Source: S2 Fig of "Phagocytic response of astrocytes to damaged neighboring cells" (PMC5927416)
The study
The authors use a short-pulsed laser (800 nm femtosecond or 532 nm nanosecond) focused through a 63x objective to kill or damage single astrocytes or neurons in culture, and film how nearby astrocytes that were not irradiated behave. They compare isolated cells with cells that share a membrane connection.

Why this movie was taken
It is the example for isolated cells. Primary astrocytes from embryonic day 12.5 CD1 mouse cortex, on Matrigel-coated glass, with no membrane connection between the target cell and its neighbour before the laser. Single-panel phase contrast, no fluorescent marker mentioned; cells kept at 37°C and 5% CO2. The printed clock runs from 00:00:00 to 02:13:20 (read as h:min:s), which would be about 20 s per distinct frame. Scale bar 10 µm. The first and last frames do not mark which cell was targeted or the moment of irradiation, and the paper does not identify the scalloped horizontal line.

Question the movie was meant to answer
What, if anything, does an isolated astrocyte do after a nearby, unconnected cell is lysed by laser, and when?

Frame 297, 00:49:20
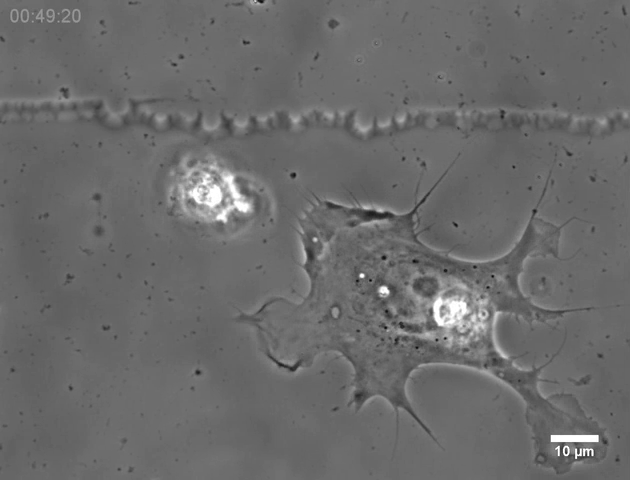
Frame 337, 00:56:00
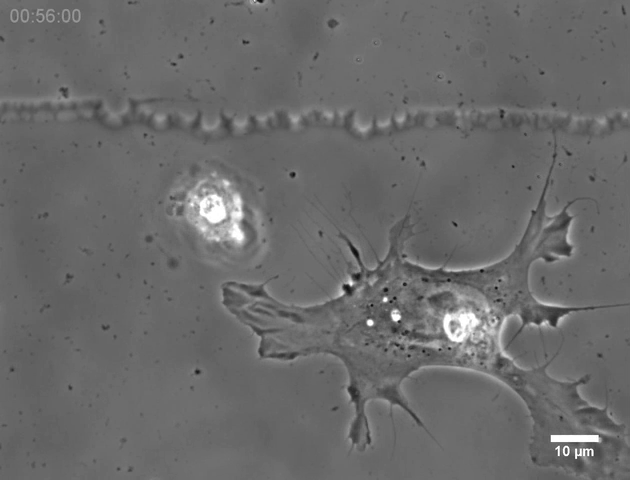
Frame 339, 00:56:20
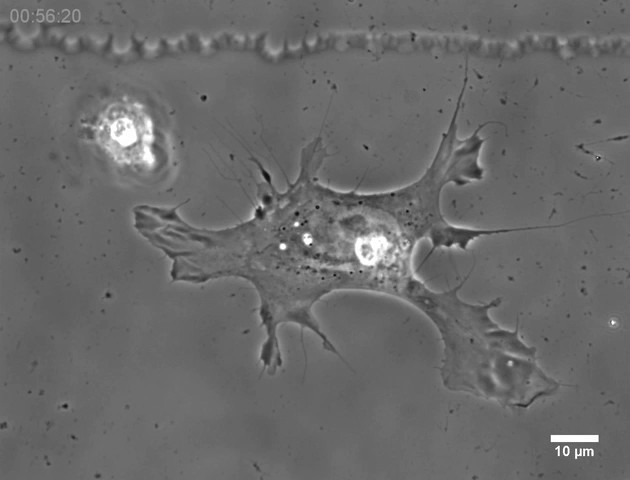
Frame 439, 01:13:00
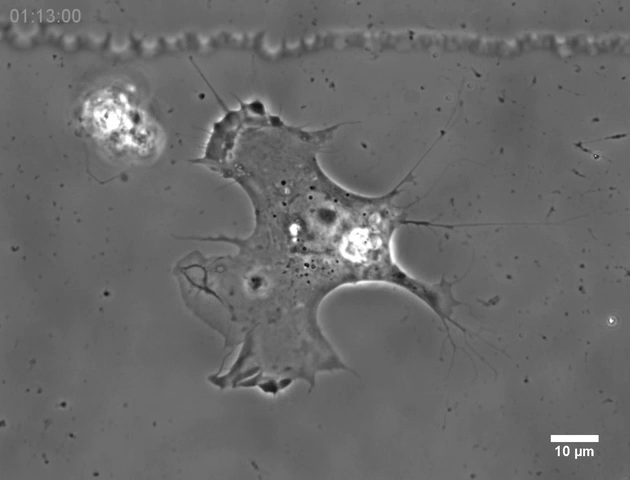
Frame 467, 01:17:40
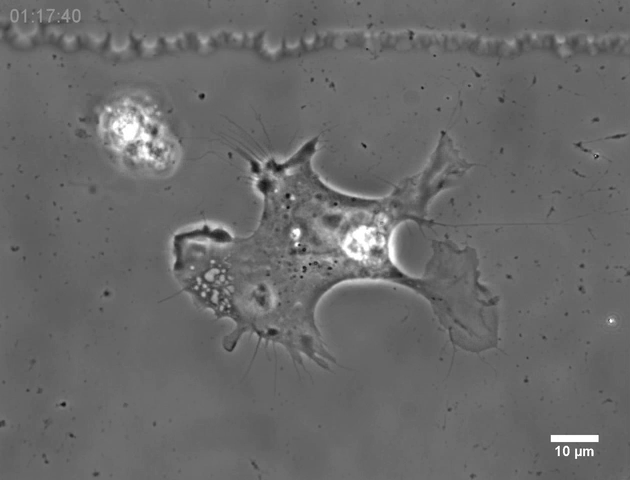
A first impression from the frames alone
The rounded cell advances in discrete steps toward its neighbour, possibly by hidden towing. Frames: the unspread smaller cell moves 5-6 µm at 00:37:00-00:38:20, about 4 µm near 00:52, 4-5 µm after 01:16:40 and about 12 µm by 01:18:00, while debris on the glass stays fixed. The displacements are broadly toward the larger cell. The 00:52 step falls within collapse of a facing lobe that had come within a few micrometres, and the 01:18 jump follows collapse of another onto fibres reaching near the smaller cell. Its granule cluster also reorients toward the larger cell around 00:52. Inference: brief contacts may leave adhesive tethers that actomyosin later pulls, so the neighbour retrieves the cell by retracting rather than by crawling to it. The first step came before any lobe collapse, so it fits least well. Flow, stored elastic tension in the smaller cell or a laser push remain possible.

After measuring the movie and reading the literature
Astrocyte may tow a dead neighbour closer
In one film, a laser-killed brain support cell moved towards a living neighbour in three sudden steps, and the largest, about 12 µm within 20 seconds, came as the neighbour's fibres reached it, which looks like a pull although no force was tested.

Pulling was not tested here: no force, fibre cutting or myosin block exists, and the case is one corpse with three steps. What is seen and what is inferred are kept apart below.

The smaller astrocyte is the laser target; Fig 2A marks it, and its 0-min panel matches about 00:11-00:12 of the film (inference). It rounds up and stays roughly in place for some 18 minutes after rounding.

The steps are real. Against fixed debris the corpse normally moves 0.17 µm per 20 s. It moved 6.3 µm at 00:37-00:39, 2.8 µm around 00:52, and, after a slow 3.7 µm, jumped at 01:17:40-01:18:00. The tracker ran out of range at the jump; landmarks read by hand give about 12 µm. All three point broadly at the larger cell. Between them there is no creep forward, and from 00:53 to 01:16 the corpse recedes 2.6 µm.

Pulling fits 1 of 3 steps well, the last. A lobe collapses and leaves straight fibres reaching to the corpse. A dark process is attached to the corpse as it lands. Granules from its old rim stay on the glass, and a trailing thread moves the other way. At 36 µm/min or more this is not crawling; the paper's astrocytes migrate at 0.5-0.66 µm/min. I infer that tension built until anchorage failed.

Much speaks against a general rule. One fibre is slack just before the jump. At 00:37 no lobe had collapsed and no thread is visible, and the corpse had been rocking undirectedly. At 00:52 floating balls swing at about the same time, so flow is a serious rival. Of three lobe withdrawals, two coincide with steps and one with the corpse receding; long periods of close apposition brought almost no motion. In 0 of 5 other films did I see towing; in S7 a similar corpse touched by fibres moved only 0.6 µm while the astrocyte crawled over it.

An out-of-plane frame (115, 00:19:00) shows a thread suspended from corpse to lobe, traceable in neighbouring frames. The cells were therefore physically linked before the 32 min given in the caption, though the owner of the thread is unknown and it is not seen at the steps.

The source paper describes contact, un-coupling and reattachment in this film but credits the closing gap to migration. Dragging of dead cells by astrocyte processes was shown in 2012 for floating corpses (PMC3312890). What remains is a single vivid example of a known act, with apparent sudden release as the added detail.

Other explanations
1. Fluid flow or a stage shock moving a loose body: about 0.2 for 01:18, 0.35 for 00:37, 0.45 for 00:52. For: undirected rocking at 205-217; floating balls left of the corpse swing around 305-315, about when the 00:52 step occurs. Against at 01:18: the trailing ball moves opposite to the corpse, the direction is exactly towards the nearest process, and the corpse stays there with the process attached.
2. Stored tension in the dead cell's own threads, one end stuck on the neighbour: about 0.1 for 01:18, 0.2 for 00:37, 0.2 for 00:52. For: the suspended thread at 111-123 could be its own. Against: the large jump comes an hour after lysis and coincides with growth of a process on the neighbour.
3. Crawling of the rounded cell: under 0.05; no lamella, speed too high.
4. Laser push: under 0.02; Fig 2A's 0-min panel matches about 00:11-00:12, long before any step.
5. Tracking or stage artefact: excluded for steps 1 and 3 as the reference is fixed debris on the glass and the only stage move is 337->339; less certain for the small step 2.

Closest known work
PMC3312890 (opened, passages): nearest. Mouse astrocytes in scratch-injured cultures adhere to dead cells with their processes and drag them to the cell body (Fig 3A, Video S1). Same act, same cell type. What is left as new: one corpse that was still holding on to the glass, apparent sudden release with residue left behind, and step sizes measured.
PMC5927416 (source, opened): contact, un-coupling and engulfment in this very film; attributes approach to migration.
PMC7481337 (opened, passages): same laser assay with calcium; extension towards dead cells, no towing in the passages returned.
PMC3791455 (abstract only): macrophage filopodia hold surface-bound bacteria until a lamellipodium detaches them; related mechanics.
PMC6032007 (abstract only): filopodial target capture.
A report of macrophage filopodia pulling in discrete steps is recalled from memory and was not retrieved: a lead only.

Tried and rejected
Bright-blob tracking lost the corpse at 473; replaced by template tracking. The first stage-jump estimate was wrong and gave a false 30 µm step; fixed in a check. Tracker search range saturated at 467->469; corrected by hand from a check, with no call left to rerun, so totals after frame 467 in a check are too low. The S7 tracker's 3.8 µm step at its stage move (frame 104) is unreliable and not used. Automatic gap saturates at 11 µm, so no lag statistics are claimed. Towing for all three steps was rejected: only 1 of 3 has visible linkage before and after.

